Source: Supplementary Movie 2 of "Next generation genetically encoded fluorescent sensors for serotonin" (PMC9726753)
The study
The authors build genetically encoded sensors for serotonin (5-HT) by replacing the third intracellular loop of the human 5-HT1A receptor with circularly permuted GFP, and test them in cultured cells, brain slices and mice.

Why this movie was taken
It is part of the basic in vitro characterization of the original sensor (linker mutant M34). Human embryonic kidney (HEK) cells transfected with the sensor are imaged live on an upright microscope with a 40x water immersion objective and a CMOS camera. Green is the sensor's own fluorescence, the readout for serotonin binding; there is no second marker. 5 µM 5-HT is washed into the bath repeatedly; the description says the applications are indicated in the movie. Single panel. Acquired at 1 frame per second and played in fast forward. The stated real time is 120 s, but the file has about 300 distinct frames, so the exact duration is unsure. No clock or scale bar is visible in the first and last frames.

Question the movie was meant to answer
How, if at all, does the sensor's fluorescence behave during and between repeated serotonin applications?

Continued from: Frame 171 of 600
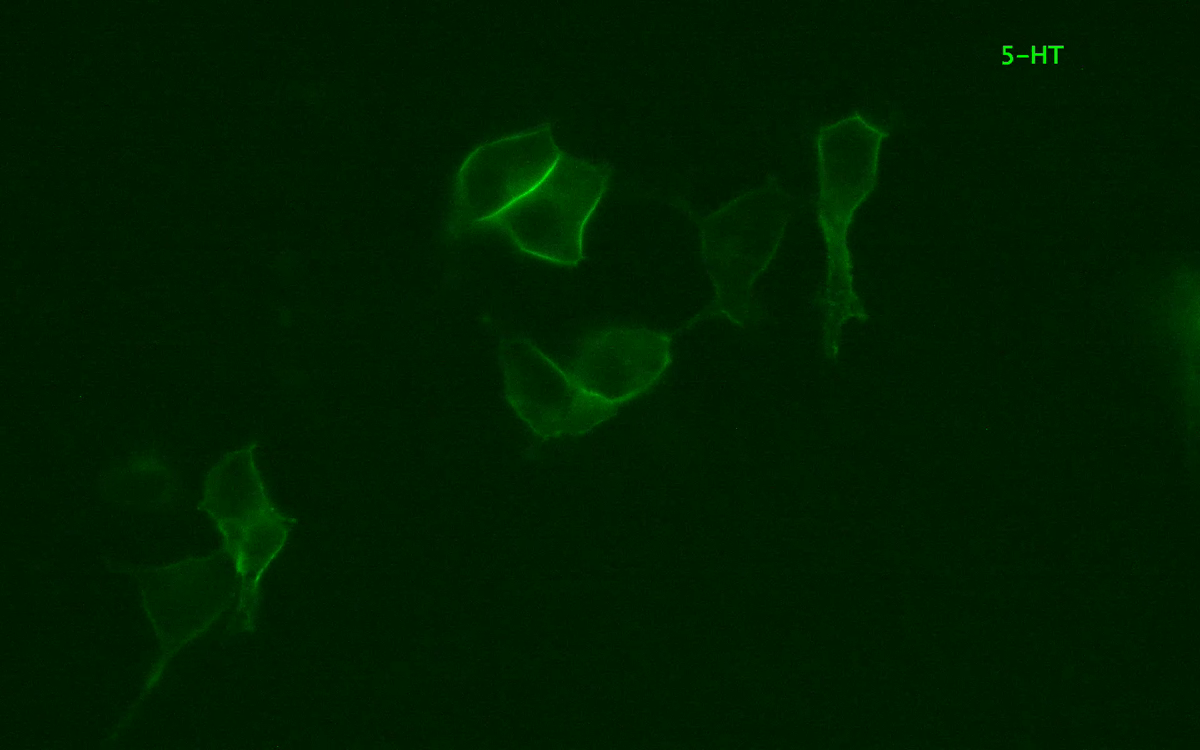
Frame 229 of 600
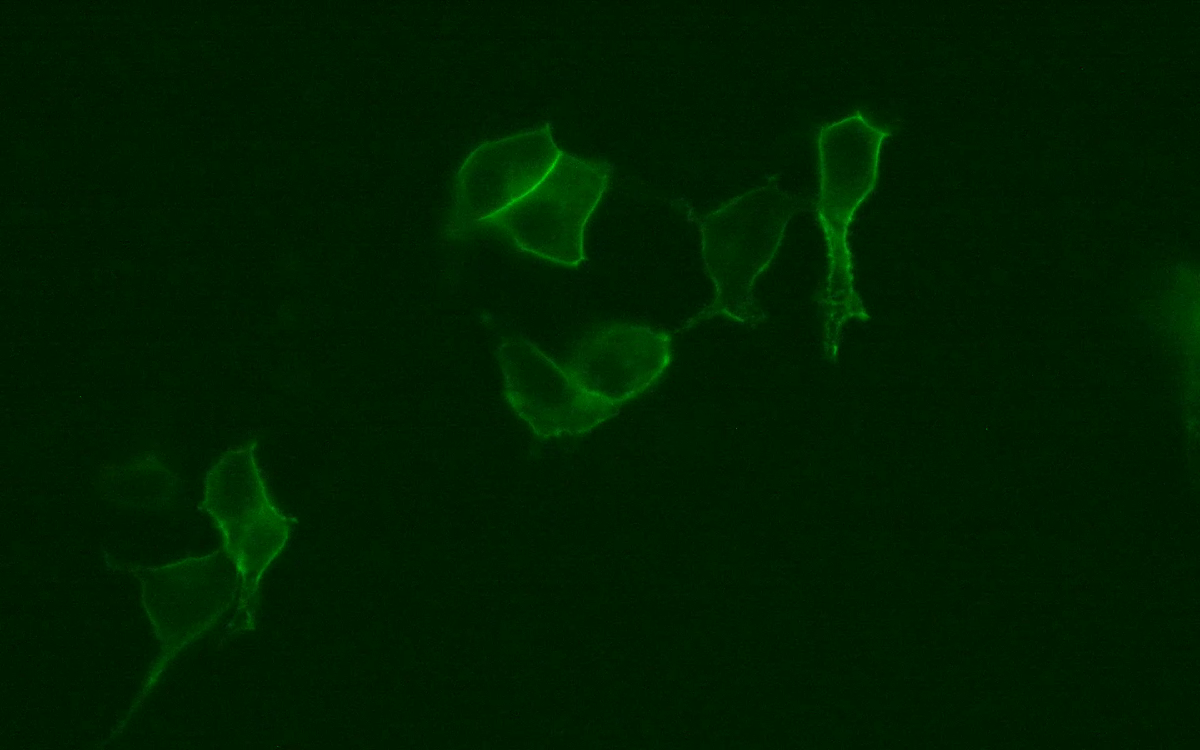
The sensor completed its second response to serotonin and is now well into recovery, so the dimming cycle can be repeated. The fastest cells reached their low within about 1 to 5 s and the junction of the upper pair last, within about 2 to 15 s; the 5-HT mark went off when most of the fall was over. Signal then climbed gradually. Fast loss and slow return fit quick binding at 5 µM, followed by a recovery limited by washout and probably by serotonin leaving the pocket. At the low point the hazy interiors outlasted the outlines, again pointing to surface receptors as the main responders.

The tailed cell and its weak neighbour have regained outlines and processes first; the upper pair and especially its junction lag. None of the junction now reaches the display limit, so saturation cannot explain its lag, and slow exchange in the cleft is favoured.

Exposed outlines fell by about 55% of their level before this application, compared with about 65% the first time. The response began from an unfinished recovery, so a smaller drop is expected in part; full recovery remains unproven.

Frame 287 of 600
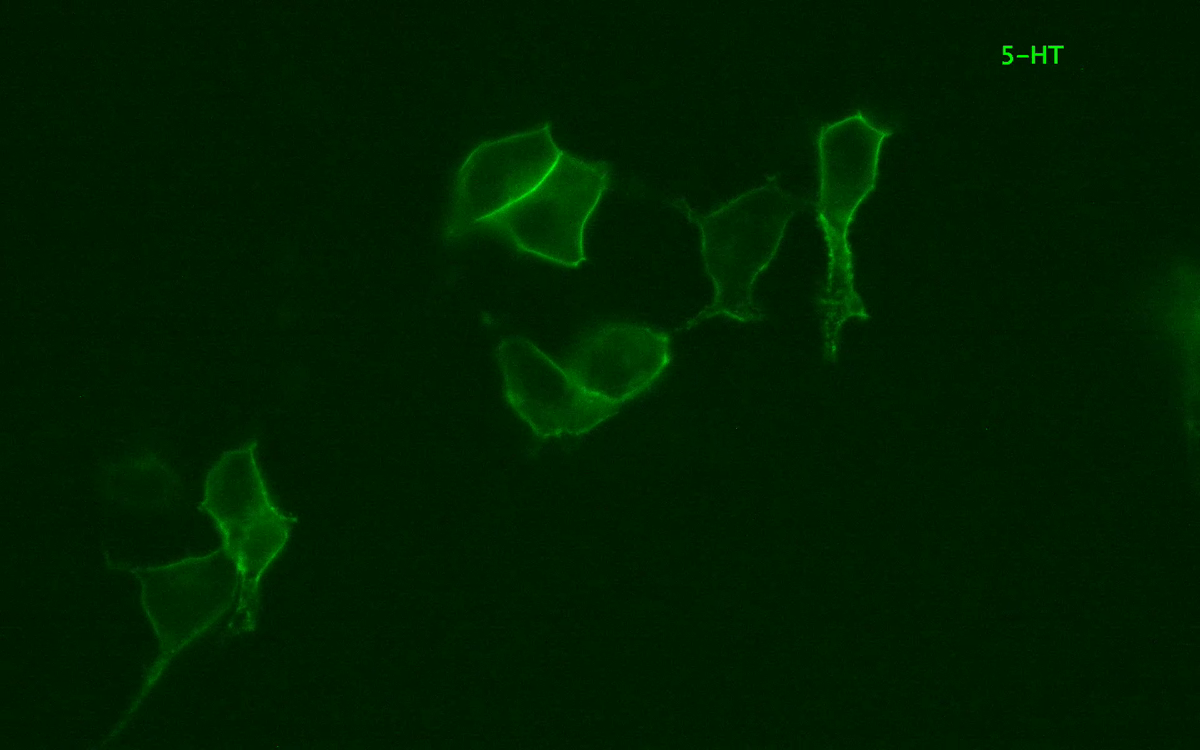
The sensor has nearly finished recovering from the second serotonin exposure, with a third application begun but not yet clearly felt. Over roughly 12 to 58 s, the upper pair and its junction, the lower pair and the far cluster gain about a fifth and then flatten. The tailed cell, further along at the start, gains about a tenth, so the same order of recovery has now appeared twice. The junction's late gain fits ligand clearing slowly from the cleft.

A gradual approach to a plateau is what washout and unbinding would produce as the last occupied receptors empty. Yet the outlines level off at about 80 to 90% of their level before any serotonin, slightly below the level reached before the second application. Some of the shortfall may be ligand still bound, but this second small step down also allows a slight loss of responsive surface sensor, bleaching or focus drift.

The 5-HT mark returned at frame 270, about 3 to 17 s ago. Apart from a change of about 2% in the thinnest cells, within the noise, the cells are still within the delivery lag seen before both earlier responses.

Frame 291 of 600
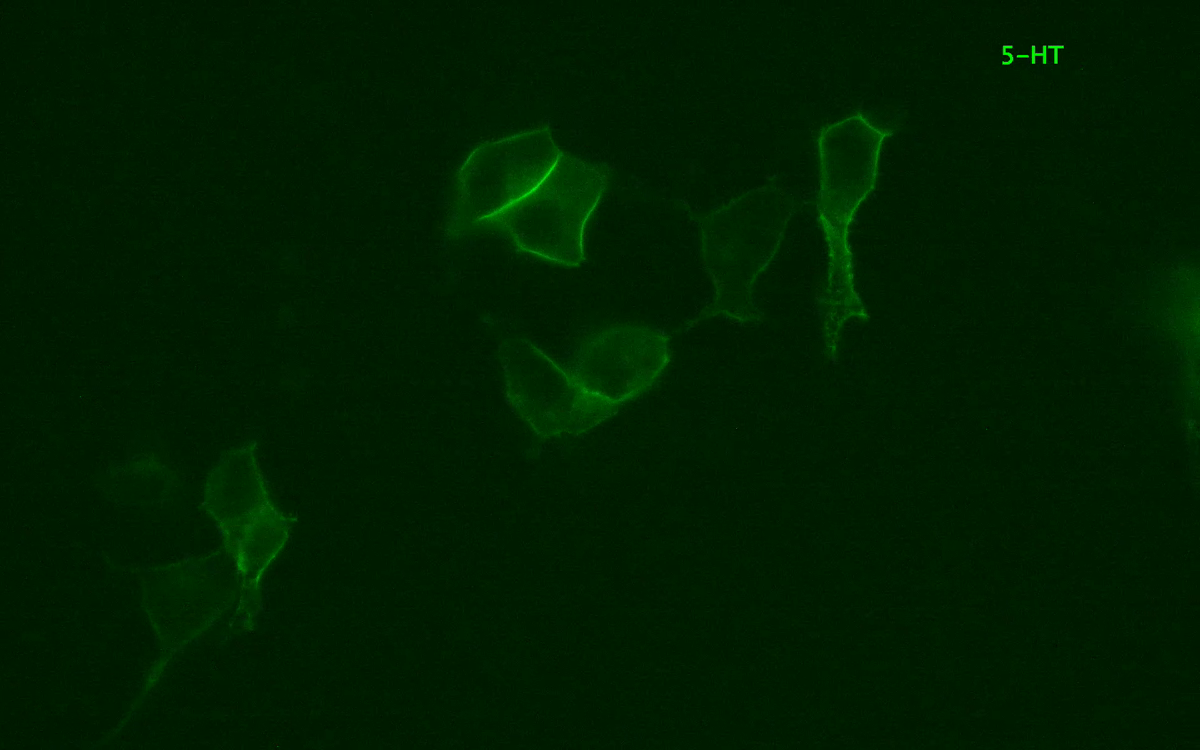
The sensor is responding to serotonin a third time, so two previous rounds of binding and release have left it able to switch again. Over roughly 1 to 4 s, membrane signal falls smoothly in the far cluster, the lower pair's free edges and the tailed cell's weak neighbour, which have lost about a third to nearly a half; the weak cell's processes fade. The tailed cell is only about a frame behind them and has lost over a quarter. The upper pair trails, its outer edges down by about a fifth and its junction by about a tenth. The drop began 17 or 18 frames after the 5-HT mark, as before, again fitting delivery time followed by quick binding.

The tailed cell falls slightly after the leading cells yet recovered first before. A single flow front would probably both reach and clear the same cells first, so flow order alone explains this poorly; inflow and washout may take different paths around the cells. Low expression does not explain early response either, because the well-labelled free edges of the lower pair lead too. The junction's cleft probably slows exchange both ways. The final depth, and thus any desensitization, is still unknown.

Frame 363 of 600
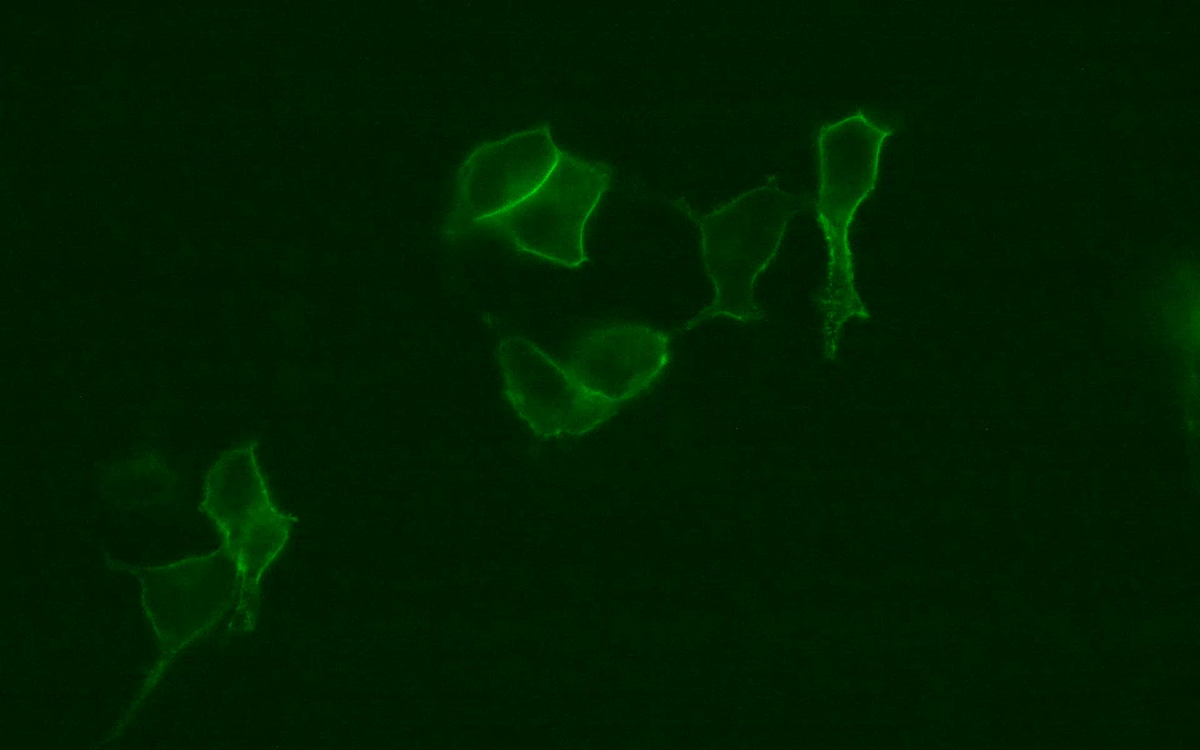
The sensor completed a third dimming and is now well into its third recovery, so serotonin binding still reverses after repeated use. Within about 2 to 12 s of the last frame, the outlines of all cells fell to a low at or slightly above the level of the earlier lows. With the 5-HT mark gone, they then climbed back over roughly 12 to 60 s. Exposed outlines fell by about 50 to 58% of their level before this application, close to the second response and smaller than the first, because the bright level has declined while the low has not. No new bright spots inside the cells suggest internalization, though a diffuse loss would not show as spots.

The tailed cell, its weak neighbour and the spread cell of the far cluster have regained crisp outlines, while the upper pair's junction remains dimmer than at the previous frame. The lower pair adds useful evidence: its shared border was still bright when its free edges had faded, and now lags them modestly. That border is far from the display limit, which strengthens the case for slow ligand exchange in the narrow cleft between cells, although a focal shift could contribute.

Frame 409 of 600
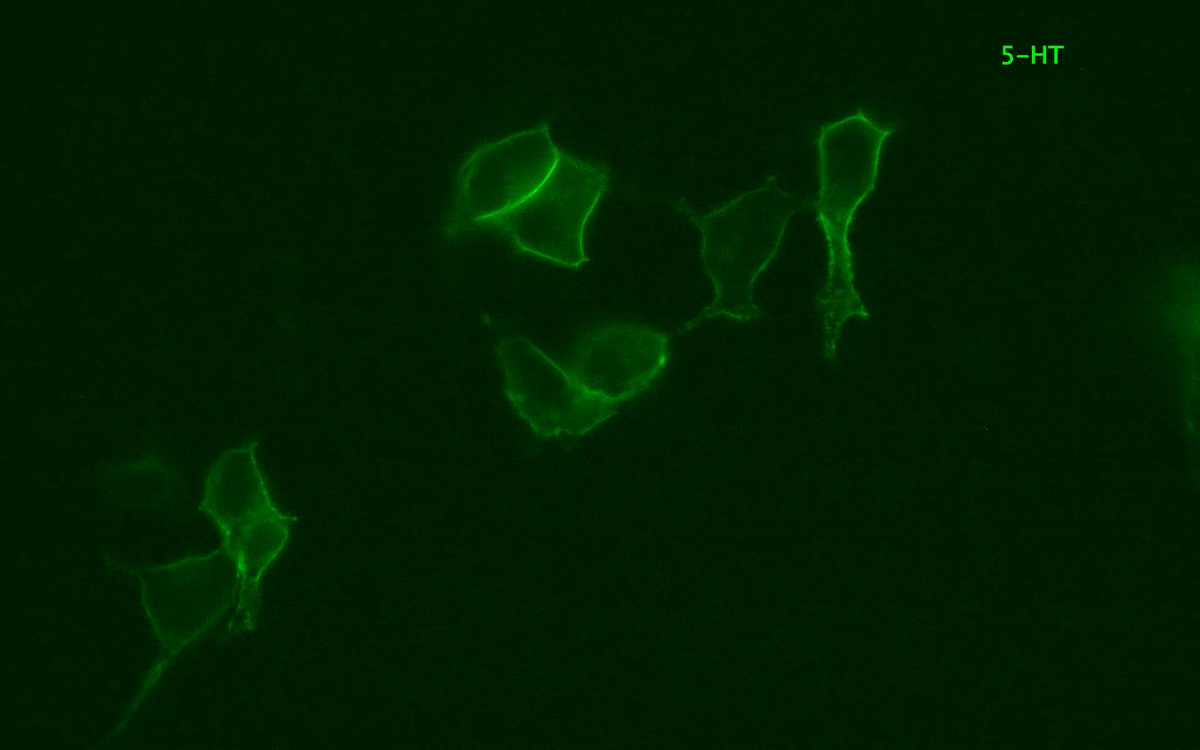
The sensor has almost levelled off after its third recovery, probably mostly unbound again, and the first sign of the fourth response is appearing. Over roughly 9 to 46 s, the upper pair's junction and the lower pair's shared border each gain about a tenth, while the tailed cell and its weak neighbour gain only a few percent. Late gains at both borders are what slow loss of ligand from the clefts between cells would produce.

The 5-HT mark returned at frame 390, about 4 to 19 s ago, so the cells are at the end of the usual delivery lag. The thin, spread cell of the far cluster, the lower pair's free edges and the weak cell have slipped by about 3 to 7% from their plateau in the last frame. These are the membranes that led before, so binding is a better explanation than focal drift.

Just before this, outlines stood at about 75 to 87% of their level before any serotonin, a little lower than at the previous plateau. Some responsive surface sensor or its brightness has probably been lost, although slow ligand release and focus may account for part of it.

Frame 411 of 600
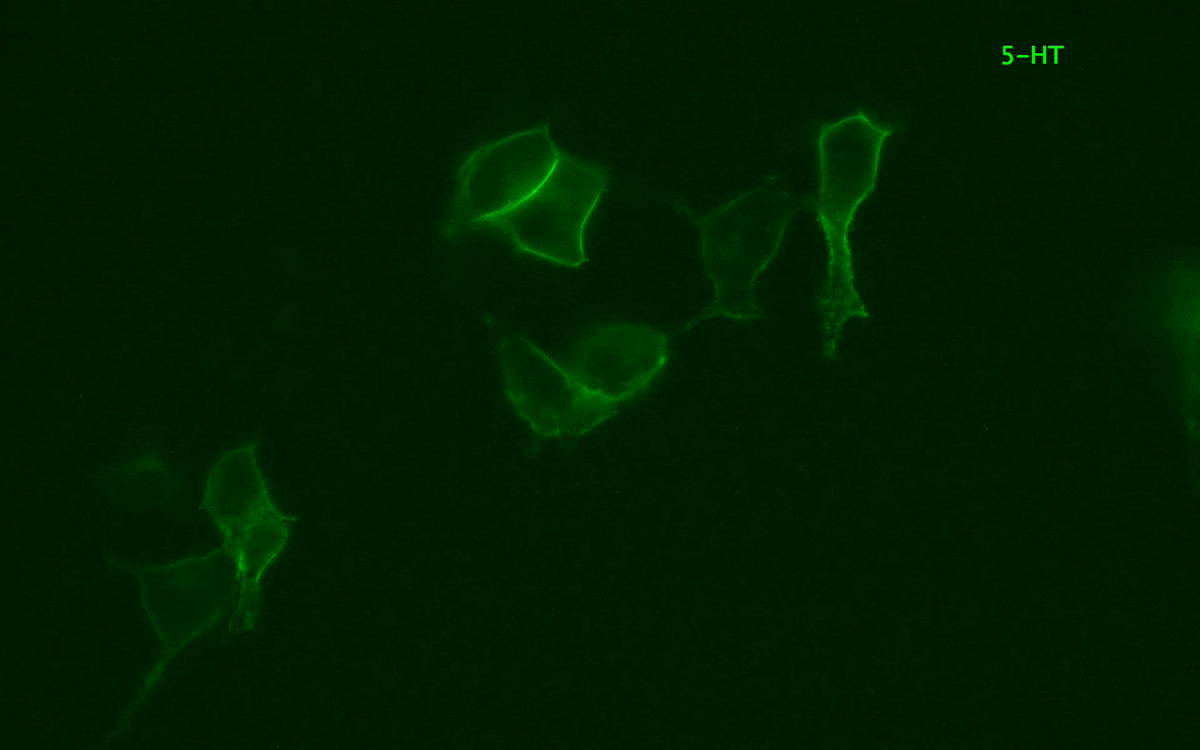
The sensor is now clearly in its fourth response to serotonin, so three rounds of binding and release have left it able to switch. In about 0.4 to 2 s, the tailed cell's weak neighbour, the spread cell of the far cluster and the lower pair's free edges lose about a fifth to a third of their outline signal. The tailed cell and the upper pair's outer edges are down by about a tenth, and the junction by about a twentieth.

The delay after the 5-HT mark and the order of fading match earlier rounds, as expected if delivery sets the lag and binding is quick. In the lower pair, bright free edges fade with the weak cells and well before the shared border beside them, so exposure to the bath predicts early response better than low expression does. In the far cluster the outlines fade more than the hazy interiors, which fits surface receptors responding while internal sensor stays unbound, though slight defocus could add to it. The final depth, and so any desensitization, cannot be judged yet.

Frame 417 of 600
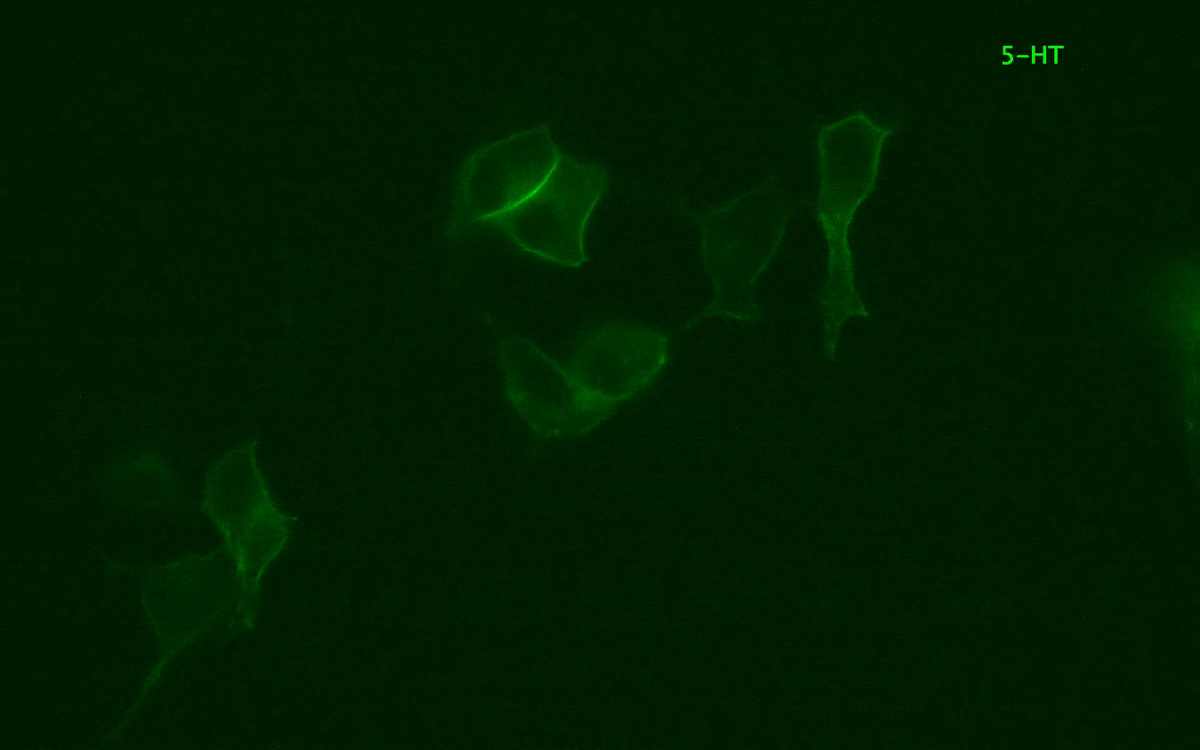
The sensor's fourth response has spread to the strongly labelled cells, as serotonin binding drives more surface receptors into their dim state. Over roughly 1 to 6 s, the tailed cell loses about two fifths of its brightness along body and tail, and the upper pair's outer edges lose about a third. The tailed cell's weak neighbour and the spread cell of the far cluster dim further, nearly losing their outlines. The lower pair's free edges fade while its hazy interiors persist, again pointing to surface sensor as the main responder.

The lower pair's shared border has now caught up and is close to its low. The upper pair's junction is only about halfway through its fall and is still the brightest membrane. Serotonin alone should diffuse through a cleft within about a second, so the delay there probably reflects two dense receptor layers capturing ligand as it enters. Every membrane of the upper pair runs a few frames late, however, so slower delivery to these two cells may contribute. The 5-HT mark is still on. Exposed outlines are nearly at their lows, but the junction is not, so the size of the whole response needs the next frames.

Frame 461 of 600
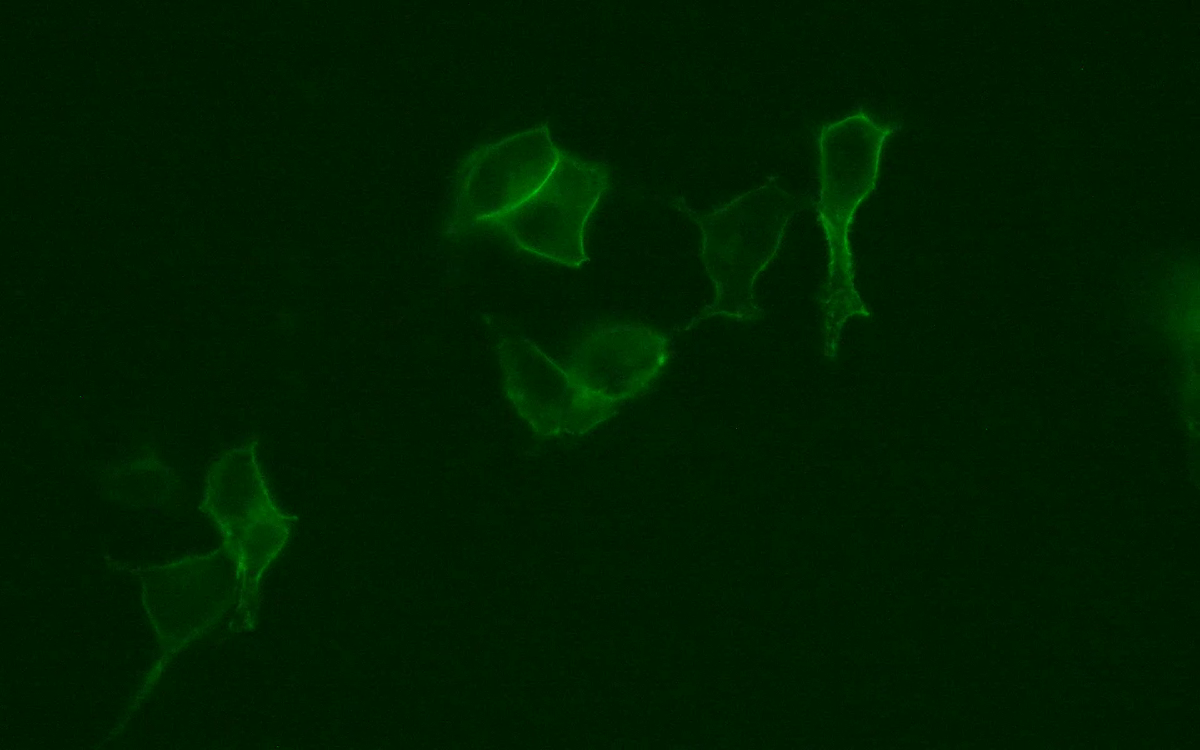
The sensor has completed its fourth dimming and is well into its fourth recovery, so binding still reverses after four exposures. Exposed outlines reached their low within about 1 to 6 s, as the 5-HT mark went off, and the upper pair's junction a little later. Signal then climbed over roughly 7 to 40 s, as expected if washout and unbinding return receptors to their bright state.

The response has run down modestly. Most exposed outlines fell by about 46 to 53% of their level before this application, compared with 57 to 67% the first time, because the bright level has declined step by step while the low has stayed about the same or risen slightly. That fits fewer responsive receptors at the surface above an unresponsive haze, but ligand still bound from earlier, bleaching and focus drift remain possible. No new internal spots appear.

The tailed cell again recovers first, followed by the crisp edges and processes of its weak neighbour and the far cluster. The upper pair's outer edges are now brighter than at the previous frame, while its junction is slightly fainter. Bleaching or a uniform brightness change would not produce opposite shifts in the same cells; slow exchange where two receptor-rich membranes meet probably explains this, perhaps through ligand rebinding there.

